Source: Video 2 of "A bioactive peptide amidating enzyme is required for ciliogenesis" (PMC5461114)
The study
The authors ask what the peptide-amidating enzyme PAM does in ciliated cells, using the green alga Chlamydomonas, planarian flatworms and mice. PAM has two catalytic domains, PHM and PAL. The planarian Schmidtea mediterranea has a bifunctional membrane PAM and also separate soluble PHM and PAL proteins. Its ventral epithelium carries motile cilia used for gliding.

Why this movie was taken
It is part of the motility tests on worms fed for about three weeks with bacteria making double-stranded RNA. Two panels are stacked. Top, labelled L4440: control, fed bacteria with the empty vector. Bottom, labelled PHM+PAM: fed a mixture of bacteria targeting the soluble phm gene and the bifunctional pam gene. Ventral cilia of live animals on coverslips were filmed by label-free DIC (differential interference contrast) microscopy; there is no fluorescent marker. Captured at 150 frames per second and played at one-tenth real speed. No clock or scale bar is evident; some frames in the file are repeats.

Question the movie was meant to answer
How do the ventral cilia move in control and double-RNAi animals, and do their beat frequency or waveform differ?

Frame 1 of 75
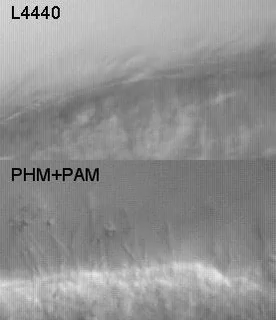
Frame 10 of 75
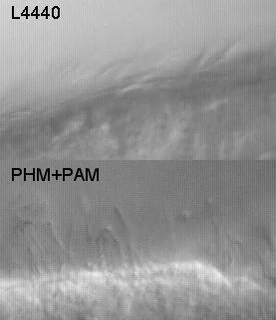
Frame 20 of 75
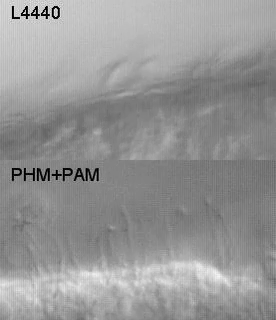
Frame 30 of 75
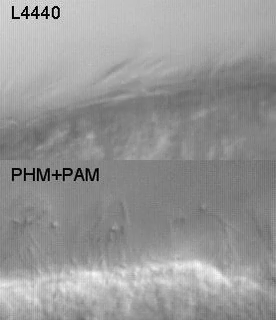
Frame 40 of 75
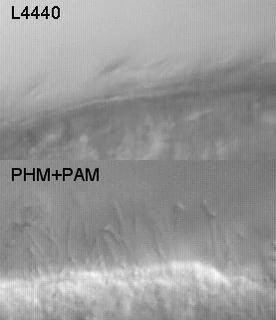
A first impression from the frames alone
Discrete bodies at or near the tips of double-RNAi cilia, several of which come and go with the beat. Seen: compact refractile bodies sit at the distal ends of several double-RNAi cilia. None is evident on control cilia, although those overlap more. The small ones return to nearly the same place each time. The one over the far group is present around frames 5-10, 20-29, 38-46 and 56-64, so it is carried by a repeating stroke and is not drifting debris. Established knowledge: ciliary tips can shed vesicles (ectosomes), tips can swell when transport or the axoneme is defective, and planarian cilia work in secreted mucus. Inference: loss of amidation may alter tip membrane, vesicle release or mucus. A curled tip seen end-on would look similar.

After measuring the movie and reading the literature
Bright dots near ends of some flatworm cilia
In one flatworm fed RNAi against two peptide-amidating enzymes, five small bright dots sit among the outer ends of the beating cilia and two of them firmly blink once per beat, but only one is clearly on a tip, and one movie cannot tell tip bodies or stuck slime from ordinary cilia seen end-on.

The test that matters most could not be run: there is one control field, one double-RNAi field and no single-RNAi ciliary movie, so nothing here can tie the dots to amidation.

Planarians glide on ventral cilia. In worms depleted of soluble PHM and membrane PAM, the remaining cilia are sparse, and a first reader saw small bodies at their ends, several appearing with the beat. After removing repeats, 30 images remain, about four beats. Five compact dots stand well above noise. Two of five, C and A2, are firmly beat-timed, at 21 and 23.5 Hz, against cilia beating at 20-22 Hz; none of 2,000 shuffled or autocorrelated surrogates matched them. A third, P, is weak. C's four bouts match the frames the reader listed, and it returns in place, so it is not drifting debris. Dot B is present in 30 of 30 images and nearly still, where cilia converge. Only one of five, D, lies clearly on a shaft end, and a beat rhythm in its position was not established.

The control field gave no sharp dots in 30 images, against 28 of 30 in the double panel with the clump and right edge excluded. But weak hits occur in 17 of 30 control images at a lower threshold, and pasted half-contrast dots were mostly missed. Control cilia lie low and overlap.

The blinking dots are most simply cilia crossing the thin focal plane steeply. A2 brightens as its neighbouring shaft leaves view, more strongly than in any of 162 windows elsewhere, though only narrowly (-0.67 against -0.64). A body on a tilting cilium would do the same. B and the large clump look like cilia stuck at a knot; the paper's SEM has such knots in double-RNAi worms and bright masses in controls.

A true tip body rests on D. Its tip outshines its own shaft in 7 of 9 images, while a neighbour's tip never does (0 of 11). Against it, D's tip is no brighter than that neighbour's shaft.

The paper uses this movie for frequency and waveform; I found no mention of the dots in the text, Figs 4-5 or the supplements examined. The nearest work I opened, PMC5450325, describes slime clusters adhering to cilia of unmanipulated planarians. What is left as new is a live view of a few such dots in one RNAi worm. Seen: the dots and two beat rhythms. Untested: identity, cause, and any link to PAM.

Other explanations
1. True tip swelling or attached vesicle (about 12%). For: D lies on a shaft end and a neighbouring cilium lacks a dot. Against: 1 of 5 dots only; tip contrast equals an ordinary shaft; D outshone its own shaft in 7 of 9 images, not all; no planarian tip bulbs in Fig 5 TEM, though few tips are in view.
2. Curled or hooked tip (about 10%). For: D's cilium bends sharply at u12 and u16. Against: nearly round dot at most phases; unresolved at this pixel size.
3. Free drifting debris: rejected for C and A2, which return in place over about four beats.
4. Noise, compression or repeated frames: rejected; repeats removed, dots 10-20 noise SD.
5. Viewing difference between panels (compatible with all above): control cilia are dense, oblique and overlapping, so their ends are hard to see. Against my own first reading that the control is blurred: its edge gradient was not lower (90th/99th percentile 3.7/6.2 control, 2.8/5.6 double), though tissue edges may contribute. Geometry, not focus, is the safer caveat. Either way, 1 worm against 1 worm cannot assign the dots to amidation.

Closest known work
Nearest: PMC5450325 (opened). Slime bodies of Schmidtea polychroa and Polycelis tenuis rupture and release flower- or star-like clusters that adhere to motile cilia. Same: material held on planarian ventral cilia. Differs: unmanipulated worms, fixed EM, not tip-specific. Left as new: only a live view of beat-timed dots in one S. mediterranea RNAi worm, identity unknown.
PMC6919629 (opened): Chlamydomonas ciliary ectosomes carry PAM; an alga, no planarian data on tips in passages read.
PMC5852006 (opened): pam-null zebrafish; suggests loss of PAM might increase tip ectocytosis. Speculative there; no tip bodies in passages read.
PMC6529398 (opened): PAM review; planarian cilia loss and cytosolic axonemes, no tip bodies in passages read.
PMC8500422 (search abstract only): bulged mammalian primary cilium tips releasing vesicles when retrograde traffic fails; different genes and cells.

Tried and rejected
Free debris; noise and repeated frames. D as a proven beat-carried body (position rhythm AR1 p=0.41). Spot width as a discriminator (overlap). Antiphase as proof of end-on viewing (periodic null too close). Control as proof of absence (half-contrast recall 28%; 29 weak control hits at threshold 2). "Control is blurred" (gradient measure did not support it). First blob script failed and was rewritten. Side note: measured peaks were about 37 Hz control (a secondary peak; slow drift dominates) and 20-22 Hz double, above Table 2's 26 and 17 Hz; cause not established.

